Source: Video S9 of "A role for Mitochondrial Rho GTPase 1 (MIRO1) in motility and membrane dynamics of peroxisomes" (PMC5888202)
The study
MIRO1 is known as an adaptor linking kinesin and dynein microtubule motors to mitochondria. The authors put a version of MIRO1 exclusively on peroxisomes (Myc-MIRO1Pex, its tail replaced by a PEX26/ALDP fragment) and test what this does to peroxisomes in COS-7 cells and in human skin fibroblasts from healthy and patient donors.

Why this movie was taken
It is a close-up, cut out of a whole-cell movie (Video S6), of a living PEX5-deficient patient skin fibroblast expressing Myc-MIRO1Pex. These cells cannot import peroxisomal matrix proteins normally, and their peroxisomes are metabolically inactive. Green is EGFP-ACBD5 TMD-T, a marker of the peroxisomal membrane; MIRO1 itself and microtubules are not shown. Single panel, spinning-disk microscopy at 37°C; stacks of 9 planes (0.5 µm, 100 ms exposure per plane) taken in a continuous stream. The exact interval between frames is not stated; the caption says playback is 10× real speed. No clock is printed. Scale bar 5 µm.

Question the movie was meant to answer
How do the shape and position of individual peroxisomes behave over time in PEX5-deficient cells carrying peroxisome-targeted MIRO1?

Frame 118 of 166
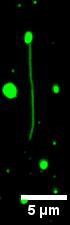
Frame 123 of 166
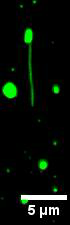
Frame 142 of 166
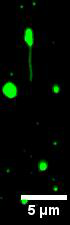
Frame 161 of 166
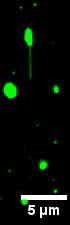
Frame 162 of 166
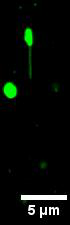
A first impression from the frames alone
After the initial snap, the tubule relaxes almost exponentially to a non-zero length of about 3.6 µm. The frames show about 6 µm lost within roughly two frames. After that the length falls from about 10.4 (118) to 6.8 (123), about 5.0 (128), about 4.4 (133), about 4.2 (137) and 3.8 (142), then holds near 3.6 µm to the end. The excess over 3.6 µm drops by a factor of e about every 6-7 frames, so one decay roughly fits everything after frame 118, while the first snap is much too fast for it. Known physics: a simple membrane tube with no force at its tip should be pulled in completely. Inference: the organelle relaxes toward a preferred length rather than just running out of speed. One untested idea is that stretching left it with too much membrane for its volume, because lumen content was lost or membrane was gained, so a stub is its new resting shape. PEX11β-type scaffolding, PEX14-microtubule binding or a re-engaged motor are alternatives. The parent also stays long and tapered instead of rounding up as at the start.

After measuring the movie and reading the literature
Recoiling peroxisome tubule stops short, leaving a stub
In one event, a membrane tube at least 16 µm long pulled from a peroxisome lets go, snaps back by nearly 8 µm in three frames, then slows almost exponentially to a stub about 3.7 µm long, whereas the other four collapses counted in the same cell (two other peroxisomes) leave no visible tube.

The cause of the stub could not be tested: this movie has one channel and no intervention, and there is one such event (1 of 5 collapses, 1 of 3 peroxisomes, one cell).

The event itself is real. A large peroxisome in a PEX5-deficient fibroblast with peroxisome-targeted MIRO1 is drawn into a tubule at least 16 µm long over roughly 107 frames and then released. It is still attached at frame 116, 14.3 µm long at 117, 10.4 at 118 and 8.6 at 119. From 119 onward it follows one exponential with a time constant of 8.1 frames, about 8 s, to 3.74 µm, with residuals of half a pixel and a plateau that does not depend on where the fit starts. The last 20 frames are almost flat, but very slow shrinkage fits about as well.

The interpretation, a preferred length, is weaker. Two other peroxisomes in the whole-cell movie lose tubules of roughly 2-5 µm completely, four times of four, within one to three frames, with one brief pause. So a stub is not a general end state. These tubes were shorter, mostly brief, and on other parents, so they do not test what a long stretch does. The claim that the parent fails to round up is not confirmed: the starting object is two touching bodies that join at frame 8, and the final body is shorter than that joined form. Area and marker signal end within the bleaching range of neighbours, although saturation limits this.

The tubule brightens about 1.5-fold on snapping back, consistent with falling tension, then dims. Over the whole slow phase it dims more than six of seven controls, but within the plateau it dims no more than controls do. Brightness therefore does not tell a taut, held stub from a slack one.

I lean, at about 0.4, to a local hold or stall on a microtubule dock, ER contact or motor. The smooth approach, with no abrupt catch, counts against it. A relaxed resting shape, slow creep and a scaffold built during the long stretch all remain open.

The source paper shows this event. Fig 3C keeps a shortened tubule to 217 s, and the Fig 3D kymograph marks two retraction speeds, 3.0 and 0.36 µm/s; the text infers elastic properties. The time constant, plateau and contrast with complete collapses are not in the parts read. A later review from the group describes rapid retraction and proposes PEX14 docking. Next: relate stub length to stretch length and duration over many collapses, with microtubules and ER labelled.

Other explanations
1) Resting shape from surplus membrane or lost lumen volume (first reader), about 0.2. For: smooth approach to a plateau independent of fit window; this was the longest tube seen, held about 107 frames. Against: 0 of 4 other collapses leave a stub; parent area and marker signal end within the bleaching range of neighbours (S6 body plus tubule about 0.64 of early value, neighbours 0.47-0.75, saturated), so neither volume loss nor membrane gain is shown, though saturation means neither is excluded. 2) Still creeping to zero, about 0.2. For: residual slope and equal fit. Against: would need a second, very slow time constant. 3) Scaffold such as PEX11beta or PEX14 built up along an old tube, about 0.1: no marker; fits the contrast with young tubes. 4) Compression or focus artefact, about 0.03: tip at a block edge, but its taper (30-70% over 1.5-2 px) resembles other frames, and Fig 3C/D show a shortened tubule. About 0.07 left for causes not listed.

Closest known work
Nearest: PMC5888202 (source, opened): same event, two-speed retraction plotted. Left as new: the time constant, the near-constant stub, and the contrast with four complete collapses. PMC10215794 (Carmichael 2023 review, same group, passages opened): protrusions rapidly extend and retract, docking proteins must exist, PEX14 proposed to dock and stabilise tubules; no recoil kinetics or residual length in the passages read. PMC4823757 (vesicle size and nanotube formation, opened by keyword): the one passage returned did not concern recoil. PMC7478960, PMC10998583, PMC6284566, PMC7001505: seen in search only, not opened. Searches were few (six) and match titles and abstracts only.

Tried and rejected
Thinning of the stub as a sign of a held tube: dropped, because dimming within the plateau (0.81) lies inside the control range. Automatic detection of tubule loss: the first threshold missed this event because the S6 tubule is dim; a lower one recovered it at S6 frames 199-202, but many hits were not collapses. Fluorescence budget in S6: body pixels reach 255 there too, so conservation of membrane cannot be tested. Landmark test: a fixed dim band at rows 83-93 lies 0.5-1.5 µm beyond the stub tip; only a brief slowdown near row 85 (frames 133-136), so an abrupt stop at it is not supported. A pause seen in collapse A (frames 2-3, tip beside another peroxisome) before complete loss could be a transient hold, but its tip also lies on a block edge, so it was not used as evidence.

